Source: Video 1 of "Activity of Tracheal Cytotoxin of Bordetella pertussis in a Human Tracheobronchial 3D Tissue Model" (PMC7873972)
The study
The authors grow human airway mucosa models from primary tracheobronchial epithelial cells and fibroblasts on a porcine small intestinal submucosa scaffold, cultured under airlift for 21-28 days, and test how tracheal cytotoxin (TCT), bacterial lipopolysaccharide (LPS) or both affect the tissue over 24 h.

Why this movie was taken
It is the baseline recording of a control model, before mock treatment with fresh medium only; no toxin has been added. The model is pinned in a dish, submerged in medium at 37°C and filmed with a high-speed camera through a 40x water immersion objective. The image is greyscale, with no fluorescent marker described, in a single panel. Recorded for 10 s at 100 frames per second, 640 x 480 pixels. No scale bar or clock is visible in the supplied frames. Such movies were used to measure ciliary beat frequency from grey-level changes over time. The paper does not identify the dark spots in the frames.

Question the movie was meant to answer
What is the ciliary activity, and how is it distributed over the field, before any treatment?

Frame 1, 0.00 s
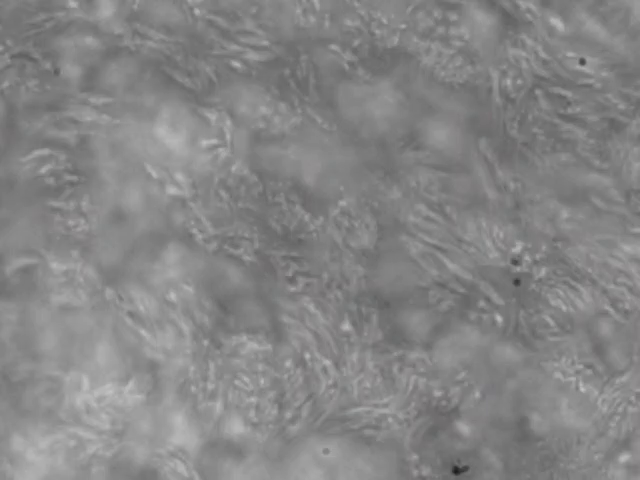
This airway epithelium, built from human cells, has differentiated far enough to carry a dense but patchy cover of cilia. Tufts of fine, hair-like shafts are resolved over much of the surface without any label, because cilia refract light differently from the medium. Between them lie smooth, blurred areas, probably the domed tops of non-ciliated cells such as secretory cells, or surface lying outside the focal plane.

In airway epithelium generally, each multiciliated cell bears a couple of hundred motile cilia, in which dynein motors burn ATP to slide microtubule doublets and bend the shaft. A fast power stroke and a slower recovery stroke, coordinated between neighbours, carry mucus toward the throat. Fibroblasts in the scaffold beneath support the epithelium.

In other airway systems, TCT, a peptidoglycan fragment, damages ciliated cells, apparently through nitric oxide made by neighbouring secretory cells, with LPS reinforcing the effect. This untreated model supplies the reference for such a loss.

The shafts lean in different directions from patch to patch, which may reflect incomplete alignment of the cells or different phases of the beat. One instant cannot separate these, nor prove beating; the following frames must.

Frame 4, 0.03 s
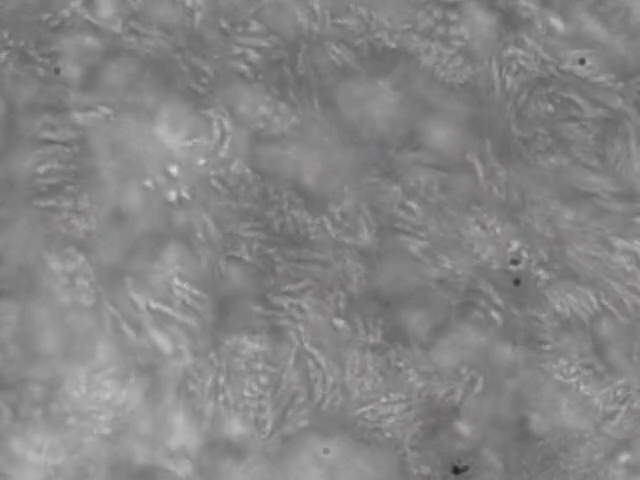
The cilia are moving under their own power: within about 30 ms, many tufts bend into new shapes while the smooth domes between them stay in place, so drift of the whole tissue cannot explain the change. In one tuft, shafts that lay lengthwise shorten into bright points, probably as cilia swing upright and are seen nearly end-on. In a neighbouring tuft, the shafts swing to a new angle and come into view as long, distinct bundles. Shafts within a tuft tend to move together, as expected if dynein-driven bending is coupled through the surrounding fluid.

Because individual patches change their lean this quickly, beat phase explains part of the variety in the first frame, although cell misalignment may still contribute. One granular patch hardly changes; it may be slow, at a turning point or poorly ciliated.

At the 10-15 Hz typical of warm human airway cilia, this interval covers under half a cycle, so it shows motion but not yet a repeating beat or its frequency.

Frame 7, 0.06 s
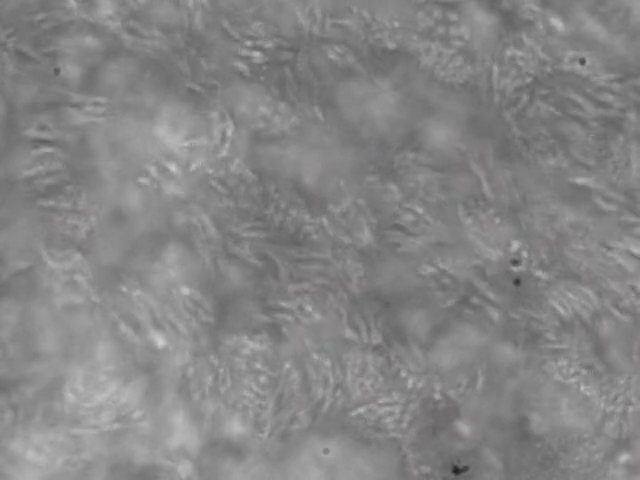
The ciliated cells keep beating, and one tuft now shows the second part of a swing: the shafts that had shortened to bright points lengthen again into slanted rods. The cilia have probably passed through an upright, end-on position and tilted over once more, though two steps cannot say whether they swung back or continued to the far side.

Other cells are at different stages. Below the paired dark spots, short parallel shafts come into view, while the shafts of a nearby tuft break up into grains, presumably as they tilt toward the viewer. This mixture fits cells beating out of step or along different axes; a travelling wave is not evident. The granular patch near the upper edge keeps its place and texture again, making a brief turning point less likely and slow or end-on cilia more so. A smaller granular patch below the dark spots is different: its texture changes step by step, so it does carry moving cilia.

The dark spots stay put, so they give no evidence of fluid transport; they may be attached debris or lie in the optics. At 10-15 Hz, 0.06 s would span 0.6-0.9 of a beat, still too short to measure frequency.

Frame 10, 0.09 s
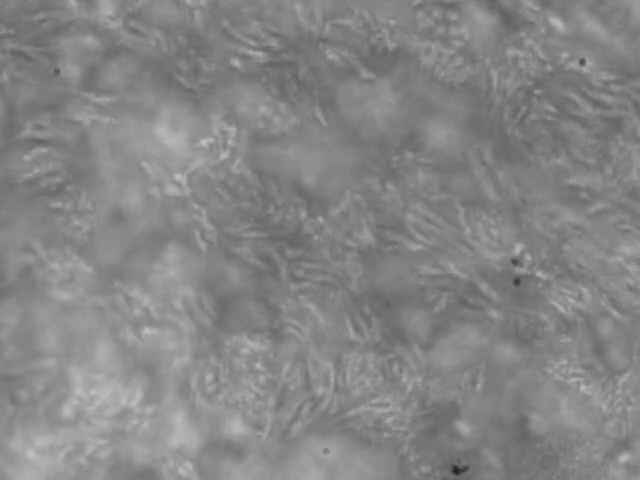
The ciliated cells are still beating, with neighbouring tufts reaching different stages at once. Beside the large smooth domes, a tuft that lay as long, roughly parallel shafts breaks into short, uneven segments, probably as its cilia tilt toward the viewer or bend out of focus. Near the centre, blunt short profiles give way to long, parallel shafts, as expected if those cilia are now lying flatter. Along the edge of one dome, a smooth bundle becomes kinked, consistent with dynein sliding that is active along only part of each shaft at a time.

The domes and dark spots hold position, so the cilia are moving rather than the tissue. A granular patch near the upper edge again changes little, supporting a real difference in visible activity between patches, although end-on viewing could hide its beat.

The fastest cells are now completing a first beat. The tuft that shortened to bright points has slanted shafts much as at the start after about 0.08-0.09 s, and the shafts near the centre again lie long and parallel, suggesting roughly 10-12 Hz there. Most other tufts have not come back to their starting shape, so slower beats are likely elsewhere. A single return cannot separate power from recovery strokes.

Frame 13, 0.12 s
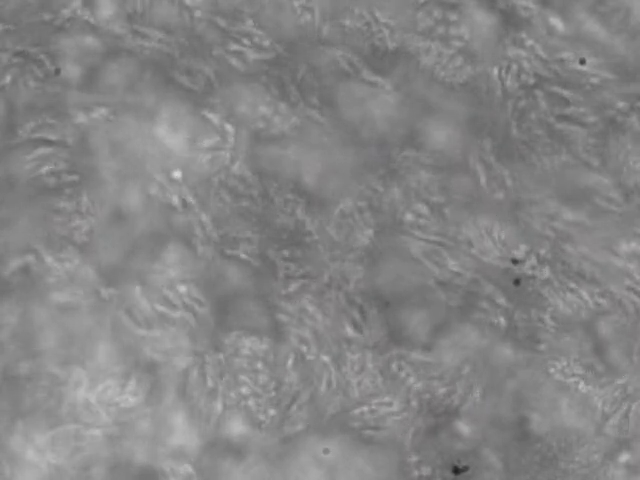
Cilia on one cell are bending together. Beside a smooth dome, a tuft that looked like short, broken segments at 0.09 s resolves within two to three hundredths of a second into several long shafts, all hooked the same way. Sharing one curvature so quickly suggests that dynein activity is at a similar stage in cilia of the same cell, probably through a common basal-body orientation and coupling through the fluid. Curved, low-lying shafts would suit a recovery stroke, but the direction of effective flow is unknown.

Other cells are out of step with it. The long parallel shafts near the centre shorten and become wavy, while a bundle at a dome's edge narrows to a bright point, presumably cilia now seen end-on.

The granular patch at the upper edge is again unchanged. Its rounded spots look coarser than ciliary tips, so it may not be slow cilia as I suggested, but a non-ciliated cell, perhaps with secretory granules.

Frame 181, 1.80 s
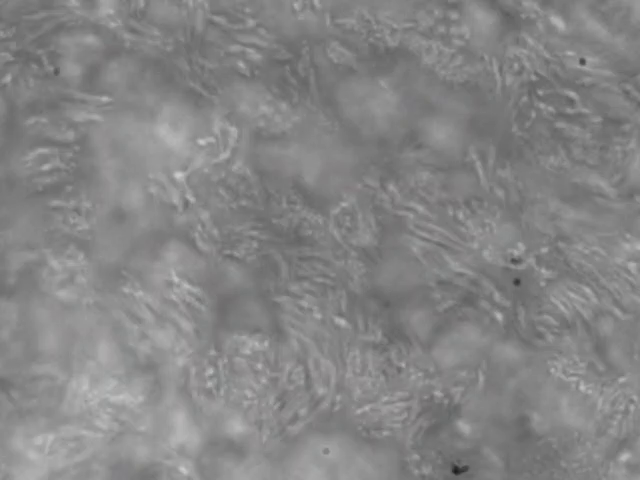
The ciliated cells have kept up their beat for 1.8 s, many cycles, with no visible loss of cilia or spread of quiet areas. The same cells carry moving tufts between the same domes, so this baseline is steady at least over this short time.

A repeating beat can now be timed, and neighbouring cells prove to have different rates. The tuft beside a dome is made of adjoining patches that beat at about 8, 9 and 11 Hz. Near another dome, the tuft with bright points beats at about 11 Hz; its points can reappear after less than one full beat, presumably because its cilia are seen end-on more than once per cycle. The bundle on the adjoining dome edge takes about 0.14 s, or 7 Hz. Such different intrinsic rates are enough to explain why neighbours beat out of step.

The coarse granular patch at the upper edge still keeps its texture, strengthening the case for a non-ciliated cell. The dark spots stay exactly fixed while the tissue creeps very slightly beneath them, and they recur at the same places in the study's recordings of other samples, so they lie in the light path. They cannot report fluid transport, and how effectively this beating would move mucus remains unknown.

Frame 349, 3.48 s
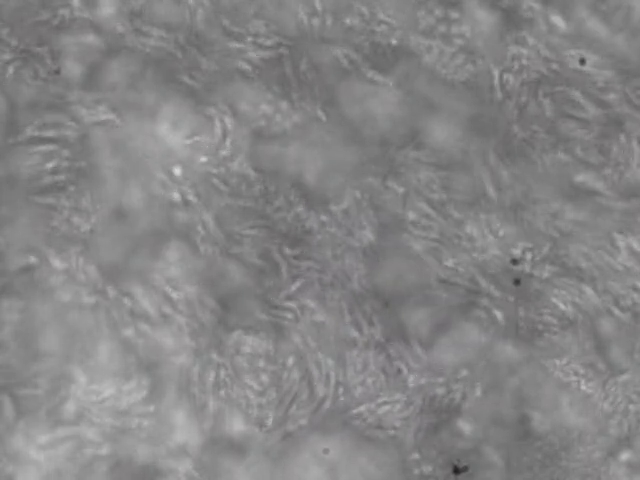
The ciliated cells have held the same baseline to 3.48 s. The same cells carry moving tufts, the smooth domes lie between them, and the coarse granular patch remains, so I see no sign of fatigue or cilia loss.

One cell beside a dome repeats a fixed order of shapes. Its shafts draw out into long, parallel, slanted rods, shrink within roughly 0.02 s to a bright point, then fade to short, faint profiles. The cycle takes about 0.12 s, or 8 Hz. The collapse looks abrupt, but over this cell's beats in this interval the long rods come into view about as fast as they go, so a slow and a fast half-beat are not established. What does repeat is the order: the bright point follows the rods rather than preceding them. The cilia probably return by a different path from the one they took out, as a beat must to push fluid in one direction, but I would not assign power and recovery strokes.

The tuft with bright points keeps to about 11 Hz and the bundle on the adjoining dome edge to 7 Hz, so cell-to-cell differences in rate persist.

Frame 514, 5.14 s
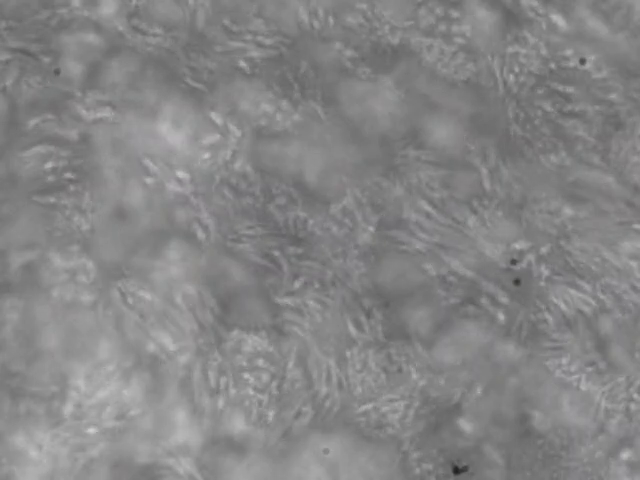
The ciliated cells hold their baseline at 5.14 s. The same cells carry active tufts between the same smooth domes, the coarse granular patch persists, and no quiet area has opened up, so ATP supply and dynein activity appear steady.

Beside one dome, a cell with long slanted shafts loses them within about 0.03 s, passes through a bright point and faint, short profiles, then extends long rods again 0.10-0.12 s after the first; over this interval it averages 8 Hz. The same order of shapes repeats, although the rods appear about as quickly as they vanish. Shafts immediately next to them reappear slightly earlier, but they belong to patches beating at about 9 and 11 Hz, so the lead changes from beat to beat. It reflects different rates rather than a fixed lag set by fluid coupling, and gives no sign of a travelling wave.

The tuft with bright points returns to the same pattern after about 0.09 s, or 11 Hz. Points also appear partway through the cycle, as expected if its cilia swing through an end-on view more than once per beat.

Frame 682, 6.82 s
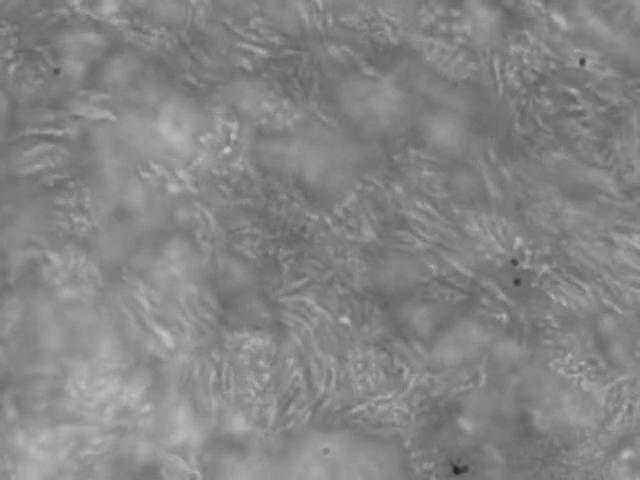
The ciliated cells sustain their baseline at 6.82 s: the same tufts beat between the same domes, and the coarse granular patch persists, so nothing suggests rundown.

In one cell beside the domes, long slanted shafts collapse within about 0.02 s to short profiles with a bright point. They fade, reappear as shorter, angled shafts, then lengthen until the long rods return. One beat takes about 0.12 s, near 8 Hz. The order rods, bright point, faint profiles recurs, supporting a beat whose return path differs from its outward path. The rods come and go about equally fast over the interval, so unequal stroke speeds are not shown.

A neighbouring tuft runs from upright rods through grains and back to rods at almost the same rate, also about 8 Hz. The two are not firmly locked, however: their relative timing slips by about a third of a beat during this interval. Similar intrinsic rates with weak coupling, or none, would explain this.

The tuft with bright points still beats near 11 Hz, with points appearing more than once in each cycle.

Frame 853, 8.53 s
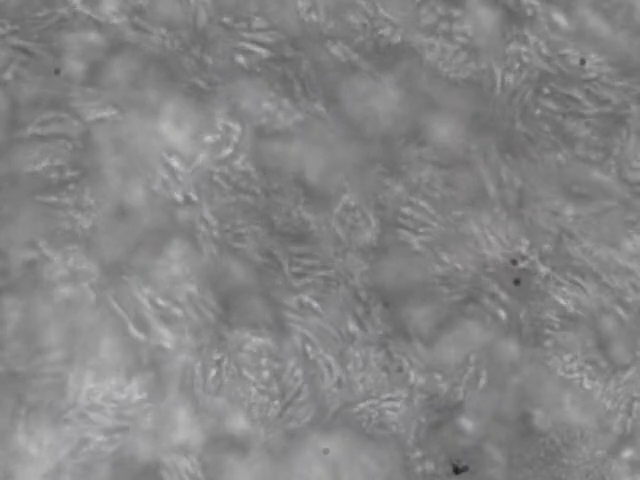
The ciliated cells hold their baseline at 8.53 s, with the same tufts active between the same domes, the coarse granular patch unchanged and no new quiet area.

In the cell beside the dome, long slanted rods persist for about 0.02 s, then collapse within about 0.02 s to shorter profiles with a bright point. These fade and lengthen again. The beat takes roughly 0.12 s, or 8 Hz, as in every earlier interval. The repeated order of shapes makes a regular, non-reciprocal dynein-driven cycle likely, with focus still a caveat; the rods form about as quickly as they vanish, so it does not show one stroke to be faster.

The neighbouring tuft breaks into grains and regains upright rods slightly earlier, also at about 8 Hz. Its timing relative to the first cell now stays nearly constant, after slipping in the previous interval. That would suit weak, intermittent coupling, or simply two nearly equal rates.

Bright points in the third tuft recur about every 0.04 s, twice within its 0.09 s beat, so its cilia probably pass end-on twice per cycle or in two staggered groups.

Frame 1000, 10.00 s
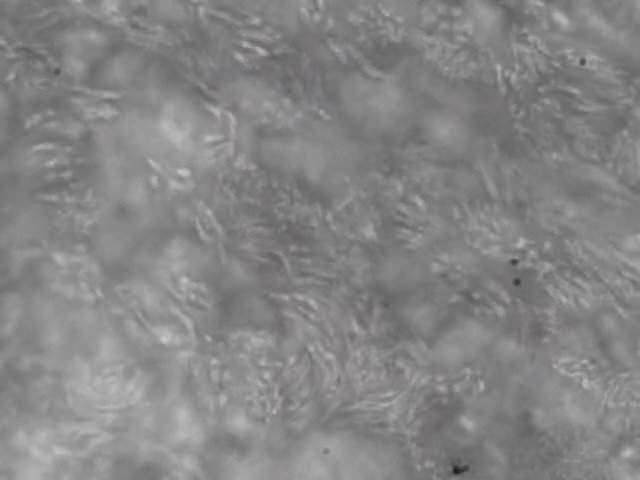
The ciliated cells end the 10 s baseline still beating, with active tufts across most of the field between the same domes and coarse granular patch. Energy supply and dynein activity have evidently been sustained, without visible rundown. The whole tissue, domes included, has crept by only a small fraction of a tuft's width, so the cilia have not shifted their posture.

In the cell beside the dome, shafts rise from short, grainy profiles into long rods, which bend and thicken toward a bright end about every 0.12 s, or 8 Hz. The rods collapse to a bright point or fade within about 0.02 s in the beats just before the end, and the last long rods are already shortening toward a bright end in the final frame. The order of shapes has therefore stayed regular to the end.

The bright-point tuft repeats both its points and its slanted shafts after about 0.09 s, near 11 Hz. The bundle on the adjoining dome edge is slower: it recovers its looped shape only after about 0.14 s, or 7 Hz. Neighbouring cells thus beat at different rates, so their relative phase changes continuously and no fixed wave can run across this boundary. Transport remains untested.

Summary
Multiciliated cells in this untreated human airway model beat throughout the 10 s recording. Known biology supplies the engine: dynein burns ATP to slide microtubules and bend each cilium. By 0.03 s tufts had changed shape while the domes between them stayed put, which showed active motion rather than tissue drift; by about 0.1 s the fastest cells had completed a beat. Measured over the whole field, the beat ranges from about 5 to 12 Hz, with a median near 9 Hz, and it forms a mosaic of patches about the size of single cells, each holding its own rate. In the tufts followed here, a cell beside a dome beats at 8.2 Hz, its neighbours at 9.3 and 10.9 Hz, the bright-point tuft at 11.3 Hz and the bundle on the dome edge at 7.0 Hz. Extra bright points come from the bright-point tuft being seen end-on about twice per beat, not from a 14-15 Hz rhythm. The cell beside the dome repeats the order long rods, bright point, faint profiles to the end, which suggests a non-reciprocal beat, but the rods appear and vanish equally fast, so unequal stroke speeds are not shown. Overall beat strength and active area stayed within a few per cent, so there was no rundown.

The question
The movie answers it for this field. Activity is sustained and widespread but patchy: about 60-70% of the area shows a clear rhythm, while smooth domes and the coarse granular patch at the upper edge show none of their own. Frequencies spread from about 5 to 12 Hz, averaging about 8.6 Hz, somewhat below the 10.1 Hz mean reported for children's nasal cilia at 37°C (PMC7545929). The kymograph samples only the 11 Hz tuft and does not represent the field. Defocus could hide beating in blurred areas. Another untreated model in the study shows a much smaller rhythmic area by the same measure, though its focus and texture differ, so a toxin effect should be judged against each model's own baseline. Transport is not shown: the dark spots are fixed in the light path, as they sit at the same places in other recordings.

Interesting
First, neighbouring cells keep different rates. Adjacent patches typically differ by about 1.4 Hz, and only a few per cent match within 0.25 Hz, so most neighbours slip through all phase relations and a stable travelling wave across the field is not possible. Similar stable frequency patches occur in zebrafish multiciliated tissue, where metachronal waves nevertheless persist (PMC9940908), so local coordination is not excluded. Confidence is high for the mosaic, low for its cause, which may be cell maturity, cilia number or dynein regulation. Follow the same cells for days and stain for cilia number and dynein arms.

Second, two neighbouring tufts with almost equal rates, about 8.2 Hz, hold a steady lag for seconds, slip by up to half a beat, then hold again. This may be weak fluid coupling, or chance. Confidence is low. Raise the viscosity of the medium and test whether such pairs lock; add tracer beads to learn whether tufts lying along different axes still move fluid, and stain basal feet and planar polarity proteins.

Third, the granular patch keeps its texture while its neighbours beat; the slow shift of the kymograph bands is whole-tissue creep, which carries this patch and the domes equally. The patch may be a secretory cell, a possible source of the nitric oxide implicated in TCT injury elsewhere. Confidence is low. Fix the same field and stain for MUC5AC, acetylated tubulin and inducible nitric oxide synthase.

